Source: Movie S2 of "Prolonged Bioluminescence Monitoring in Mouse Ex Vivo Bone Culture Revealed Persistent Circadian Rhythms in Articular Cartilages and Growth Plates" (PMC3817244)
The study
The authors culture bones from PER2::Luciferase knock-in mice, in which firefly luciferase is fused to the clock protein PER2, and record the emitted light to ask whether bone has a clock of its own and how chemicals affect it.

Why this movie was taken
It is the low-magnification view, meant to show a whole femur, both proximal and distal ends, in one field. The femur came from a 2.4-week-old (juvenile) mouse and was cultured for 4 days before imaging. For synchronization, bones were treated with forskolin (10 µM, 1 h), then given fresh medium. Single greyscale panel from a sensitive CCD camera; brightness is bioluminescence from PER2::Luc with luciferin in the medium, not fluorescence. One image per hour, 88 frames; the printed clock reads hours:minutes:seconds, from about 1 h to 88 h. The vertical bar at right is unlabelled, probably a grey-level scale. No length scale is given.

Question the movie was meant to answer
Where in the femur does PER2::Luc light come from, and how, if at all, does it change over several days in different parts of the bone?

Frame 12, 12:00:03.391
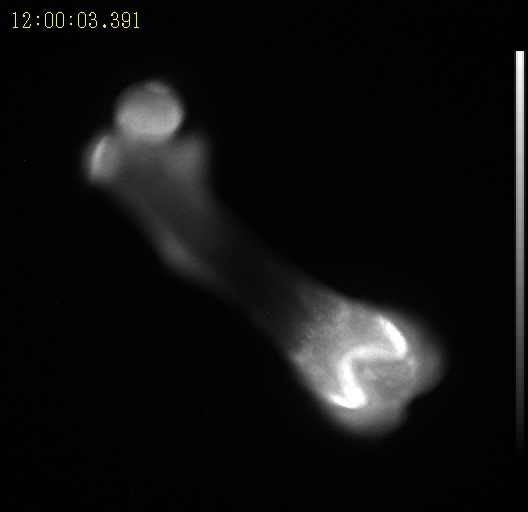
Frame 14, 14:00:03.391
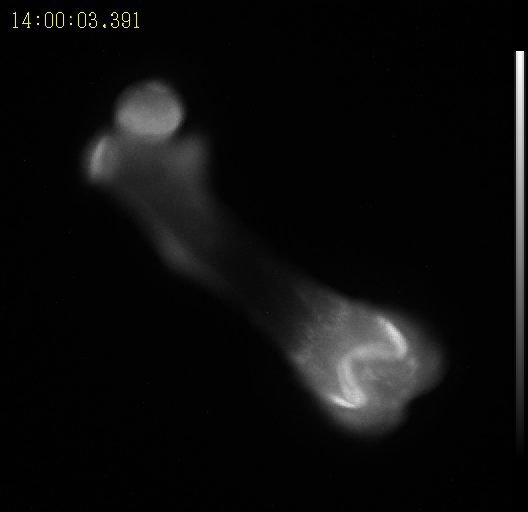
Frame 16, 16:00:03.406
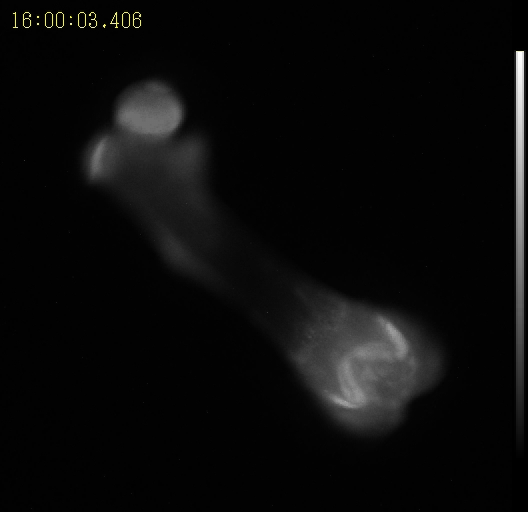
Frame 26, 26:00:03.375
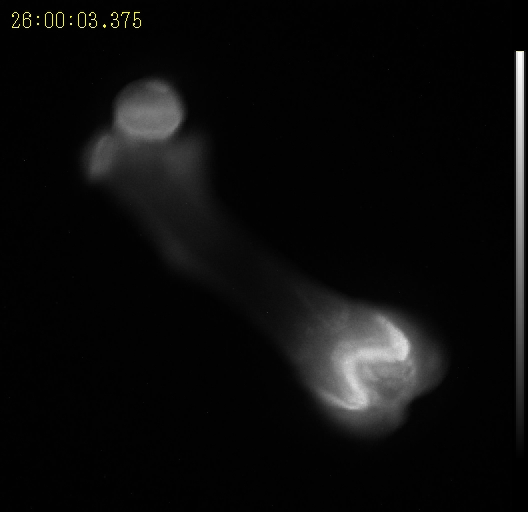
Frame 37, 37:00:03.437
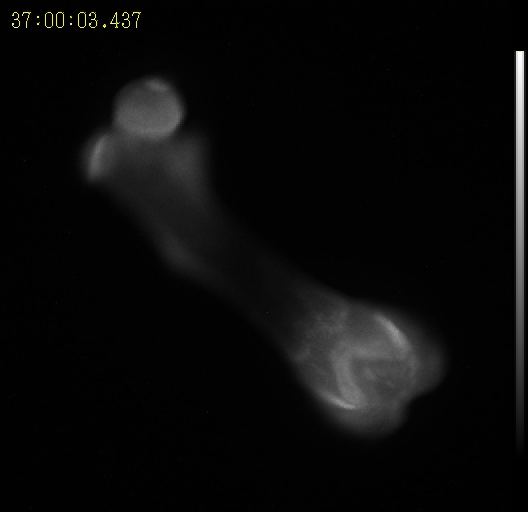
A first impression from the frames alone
Two growth plates repeat the same alternation: broad band while rising, thin sharp line while falling. Seen: the distal plate's outer limbs are broad bands during each rise (about 23-28, 48-53, 73-78 h) and thin to sharp strips during each fall (about 14-18, 35-42, 58-65, 80-88 h). The greater trochanter's line does the same, softening when neighbouring tissue brightens and reappearing when it dims. The surviving distal strip seems to lie toward the epiphyseal or outer edge of the limb, while light is lost from the shaft side. Established: growth plates are layered from resting through proliferating to hypertrophic chondrocytes, with perichondrium at the rim. Inference: one thin layer, perhaps resting cells or perichondrium, runs hours behind the rest in both plates, so clock phase may depend on zone or maturation stage. If so, each chondrocyte might shift phase as it matures. The notes describe each site separately but not the shared motif.

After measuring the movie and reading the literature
Clock timing differs across young bone cartilage
In one cultured young mouse femur, the daily clock glow peaks about 1–3 hours earlier on the joint side than on the shaft side of the main knee-end growth plate, while in the hip-end greater trochanter it is an outer line that runs late, so the two sites do not share one late layer as first proposed.

Three tests this claim needs are missing: histology of this bone, a section cut across the plate, and a second juvenile femur. One test I could run, mixing two tissues, came out partly against a graded plate. So what follows is about one bone.

The first reader saw glowing lines broaden as PER2::Luc light rose and sharpen as it fell, in both the distal growth plate and the greater trochanter, and proposed one shared late layer. The changes of shape are real; the shared layer is not supported. Between 15 and 88 h the tissue is unsaturated and still, and I measured widths relative to each profile's own peak. Broadening during the rise was found in 4 of 5 upper-limb cuts, 4 of 6 lower-limb cuts and 6 of 6 trochanter cuts. In the lower limb it is about 1 px outside the first cycle.

The central, Z-shaped part of the same plate does the reverse in 8 of 10 cuts, with one unchanged and one opposed. There light begins on the epiphyseal side and ends on the shaft side: 10 of 10 cuts, by 1.2-3.2 h. The femoral head agrees in 6 of 7 columns, centre before shaft-side rim. In the trochanter the order is different: an outer line lags shaft-side tissue in 6 of 6 cuts, by 2.7-4.3 h, or about 6.5 h once local glow is removed. The limb lines lag by 0.2-1.0 h only. Because the order reverses, one resting-cell or perichondrial layer cannot be late at both sites.

The gaps widen each cycle: 1.9 to 2.7 h in the plate (cut v), 2.9 to 6.1 h in the trochanter, 1.5 to 5.5 h in the head. That suggests tissues drifting apart at different periods after a common forskolin reset, rather than a fixed offset set by maturation stage; the recording is too short to settle it.

The cause is untested. Mixing just two time courses, epiphyseal edge and metaphysis, reproduces the central band to 1-7%, against about 1% noise. Overlap of cartilage with late bone or marrow is therefore the leading reading, and a gradient through chondrocyte zones a minority one (about 25%).

The adult bone in Movie S1 shows no reproducible gradient, but its plate saturates. The source paper averages whole regions (Fig. 3F), as does the nearest other study opened, PMC4772627. What is left as new is the timing order inside those regions. Hourly imaging of several juvenile plates in section, followed by collagen II and X staining, would decide.

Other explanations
1. Display, saturation, drift or brightness scaling: rejected for frames 15-88. About 3%.

2. Two-tissue mixing (epiphyseal-side cartilage plus late metaphyseal bone or marrow), rather than a gradient within cartilage. For: the two-source fit above; phase beyond the plate is late (about 6-7 h). Against: residuals of 2-7% over about 1% noise in most positions, and on cut v the shaft edge (6.95 h at d 48) is slightly later than tissue just beyond (6.5 h at d 52), though that 0.45 h is only about twice its standard error of 0.2 h. About 55%, the leading reading.

3. Edge-on perichondrium or surface cartilage making the sharp outer lines. For: limb lines and trochanter line lie near the outer rim; limb lags are only 0.2-1.0 h raw. Against: not directly testable without histology. Likely for the limbs (about 55%).

4. Unequal periods, or uneven forskolin reset and luciferin/oxygen access. For: gaps widen each cycle (trochanter 2.9 to 6.1 h, head 1.5 to 5.5 h); trochanter excess best fit 27.7 h vs 25.0 h for its neighbour. Against: that period rests on two peaks, and free-period fits were unstable for the head. Uneven initial reset alone would give constant gaps, not growing ones. Unequal periods about 50% as a contributor; not exclusive of 2 or 3.

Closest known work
Nearest opened: PMC3817244 (source). Same movie and same rhythmic regions. Left as new: timing differences inside those regions, their order (epiphysis first in the central distal plate and the head centre first; outer line last in the trochanter), and their widening by cycle.

PMC4772627 (passages): same group, PER2::Luc imaging of fractured femurs; fracture site 25.7 h, growth plate 25.1 h; PTH shifts both. Same: regional differences within a femur. Differs: regions averaged, no layers in the passages read.
PMC10646113 (passages): loading and osmolarity reset femoral-head cartilage and disc clocks; no within-plate phase in the passages read.
PMC5446006 (passages): PER2::Luc imaging of disc, annulus and nucleus both rhythmic; no phase order described in the passages read.
PMC9131279 (passages): rhythm emerges during human chondrogenic differentiation; no spatial phase.
Search hits not opened: PMC4638193, PMC6985652, PMC10969332. The group's PTH paper on the growth-plate clock (ref. 19 of PMC4772627) was searched for and not found; it could contain phase detail. Phase waves within explanted SCN are established knowledge, so the general kind is known.

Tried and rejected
- Shared motif in both plates: rejected; reversed in 8 of 10 central cuts.
- Limb line 'hours behind': only 0.2-1.0 h raw, about 1.5 h as local excess.
- Smooth gradient as the only account of the central plate: not established; two-source mixing fits to 1-7%.
- Fixed phase offset between layers: not supported; gaps widen each cycle. My first report said they grew only slightly; for trochanter and head they double or more.
- Display, saturation, drift, offset and gamma: rejected for frames 15-88.
- Movie S1: first phase map wrapped and used a wrong period; redone with saturated pixels masked and by trough timing; no reproducible gradient.
- Shaft-edge excess on cut v went negative; not used. Free-period fits unstable for the head; no firm period claim made.

